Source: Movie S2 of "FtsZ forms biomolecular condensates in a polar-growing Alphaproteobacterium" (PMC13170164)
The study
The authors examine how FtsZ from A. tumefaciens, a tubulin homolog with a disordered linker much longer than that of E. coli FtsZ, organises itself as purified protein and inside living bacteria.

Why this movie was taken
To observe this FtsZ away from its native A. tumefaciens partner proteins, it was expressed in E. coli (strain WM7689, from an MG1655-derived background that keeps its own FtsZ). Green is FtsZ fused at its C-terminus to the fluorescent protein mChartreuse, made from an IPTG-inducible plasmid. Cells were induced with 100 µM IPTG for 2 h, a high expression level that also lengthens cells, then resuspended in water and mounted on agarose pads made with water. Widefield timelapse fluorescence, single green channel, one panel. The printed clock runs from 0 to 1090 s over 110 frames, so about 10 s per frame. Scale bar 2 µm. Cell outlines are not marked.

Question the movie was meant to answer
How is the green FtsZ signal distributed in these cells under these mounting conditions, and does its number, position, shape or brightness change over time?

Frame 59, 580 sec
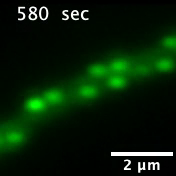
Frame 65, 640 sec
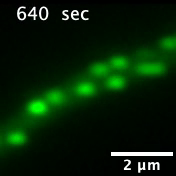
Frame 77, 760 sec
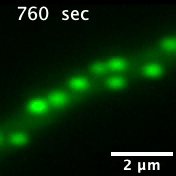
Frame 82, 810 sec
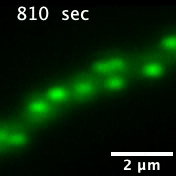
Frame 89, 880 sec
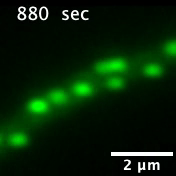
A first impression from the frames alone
FtsZ foci either fuse within tens of seconds or stay in contact for over a minute without progress, suggesting a barrier at the surface rather than a uniformly viscous interior. Seen: the close-cluster pair goes from an elongated body at 560 s to a rounder, bright focus by 580 s, and the far-end pair goes from an even bar at 640 s to nearly round by 680 s. The upper pair stays bridged about 0.4-0.5 µm apart from about 810 to 890 s without steady shortening, then opens. Known: two droplets limited only by internal viscosity should shorten continuously once a neck forms, at a rate set by size, viscosity and surface tension. Inference: the two outcomes suggest that opening a neck is the slow step, perhaps because a linker-rich or filament-rich surface, charge, or a thin layer of cytoplasm holds the foci apart. Once a neck opens, relaxation is quick. The background does not predict this two-step behaviour. The main weakness is depth: pairs that never fuse may not truly touch.

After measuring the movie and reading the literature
Some FtsZ spots merge; touching-looking neighbours stay apart
In one bacterium, four pairs of FtsZ spots merged while two neighbouring pairs stayed side by side for minutes and then parted, but these pairs sit at the microscope's resolution limit, so the movie cannot show whether they touched or whether a surface barrier kept them from merging.

What cannot be settled comes first. Whether held FtsZ foci touch needs 3D imaging, which the movie lacks. I tested for extra light between held foci, beyond blur: about -1% for the upper pair and +1% for pair d/e. But the pair that was actually fusing gave the same result, so the test cannot tell a neck from overlap.

The first reader's observation holds in this one cell. Four pairs merged. The far-end pair closed from 0.61 um at 620 s to 0.34 um at 670 s and was an ordinary focus by 700 s; the lower pair rounded between 550 and 580 s. Two pairs were held and then parted: the upper pair stayed 0.43-0.54 um apart from 840 to 940 s and ended 0.85 um apart. The other, d/e, is the more telling. Focus d sat beside e for about 300 s, then left and fused with c in 20-30 s. So one stalled focus could still fuse.

A surface barrier does not follow. Unconnected spots this blurred show almost no dip below 0.45 um, so 0 of 3 waiting pairs, counting one in A. tumefaciens, is shown to be in contact. The far-end pair shortens steadily from first overlap with no hold. The six mergers in Movies S2 and S1 take from about 20 s to perhaps 200 s, without a clear division into fast and stalled; six events are too few to exclude one, and the slowest may be partly fading.

Evidence against my own reading matters too. In the defocused frame at 240 s, d and e stay sharp while c blurs, so d and e were probably at similar depth and simple depth separation is not supported for them. The hold is long for independent neighbours. One of two S1 mergers waits about three minutes near 0.5 um and then closes within about a minute, as a wait-then-fuse step would.

The paper labels all six mergers in Fig. 4, and even e left behind, without timing them. Figs 5, S4 and S5 are stills; S5 puts foci between nucleoids, a possible spacer, but no nucleoid was stained in this movie. Fuse-or-arrest behaviour is known in simulated droplets.

My reading is that the heterogeneity is real and its cause untested: close neighbours not in proven contact (about 0.45), tethering or partial arrest (about 0.2), surface barrier (about 0.18).

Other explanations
1. Surface barrier, then fast relaxation. About 0.18 (raised because the depth probe went against depth offset for d/e). For: d held beside e about 300 s, then fused with c in 20-30 s (1 focus); S1 ab waits about 180 s near 0.5 um, then closes within about 60 s (1 of 2 S1 mergers); d and e probably share a depth. Against: 0 of 3 waiting pairs is shown to touch; gh (1 of 1) has no hold; durations are about 20, 20-30, 60-70, 60 after a wait, 100 and up to 200 s in 6 mergers, with no clear split, though 6 cannot exclude one.
2. Foci partly arrested, or tethered by filaments. About 0.2. For: slow S1 cd and fab; long constant spacing; these foci can become filaments (Movie S3). Against: FRAP half-life 5.8 s, 80% mobile, measured in A. tumefaciens and not here. No filament is resolved between held pairs.
3. Some mergers are loss of one focus or movement out of focus. About 0.12 overall, most likely for fab (1 of 4 S2 mergers). Against for gh: fitted volume about 6,200 before, 7,600 at 630 s and 5,500-6,000 after, which display drift makes approximate.
4. Pure display or focus artefact. About 0.05: scaling does not move spots apart.

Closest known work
Nearest opened: PMC11788481 (passages). Simulated sticker-spacer droplets in contact either fuse or arrest, set by sticker exchange. Same: fuse-or-stall. Differs: theory, with contact known. Left as new: only the timed record in one bacterium, including one focus that waits beside one neighbour and fuses with another.
PMC13170164 (source, opened): same mergers, no timing analysis.
PMC9512792 (passages): PopZ condensates fuse in human cells, and mutants show arrested fusion tied to gelation; other protein and host.
PMC9974302 (passages): FtsZ/SlmA condensates in vitro; no fusion kinetics in the passages returned.
Not opened, abstract only: PMC8613291 (chromatin network retards nucleolar coalescence), PMC12548355 (charge suppresses coarsening, theory).

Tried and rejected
Neck test: failed its positive control. Depth probe from defocused frames: against depth offset for d/e, inconclusive for the upper pair; it overturned my earlier preference for depth overlap at 320 s, which now stands only as one option beside reversible merging or in-plane approach. First width series for cd and both S1 pairs was off target and was replaced by a check. Fits at the 516 nm bound (upper pair mostly before 840 s, early S1 cd, some fab and ab frames) not used. Late fab and late S1 ab two-spot fits are unreliable once one spot remains. Searches for in-cell bacterial fusion times found nothing closer.

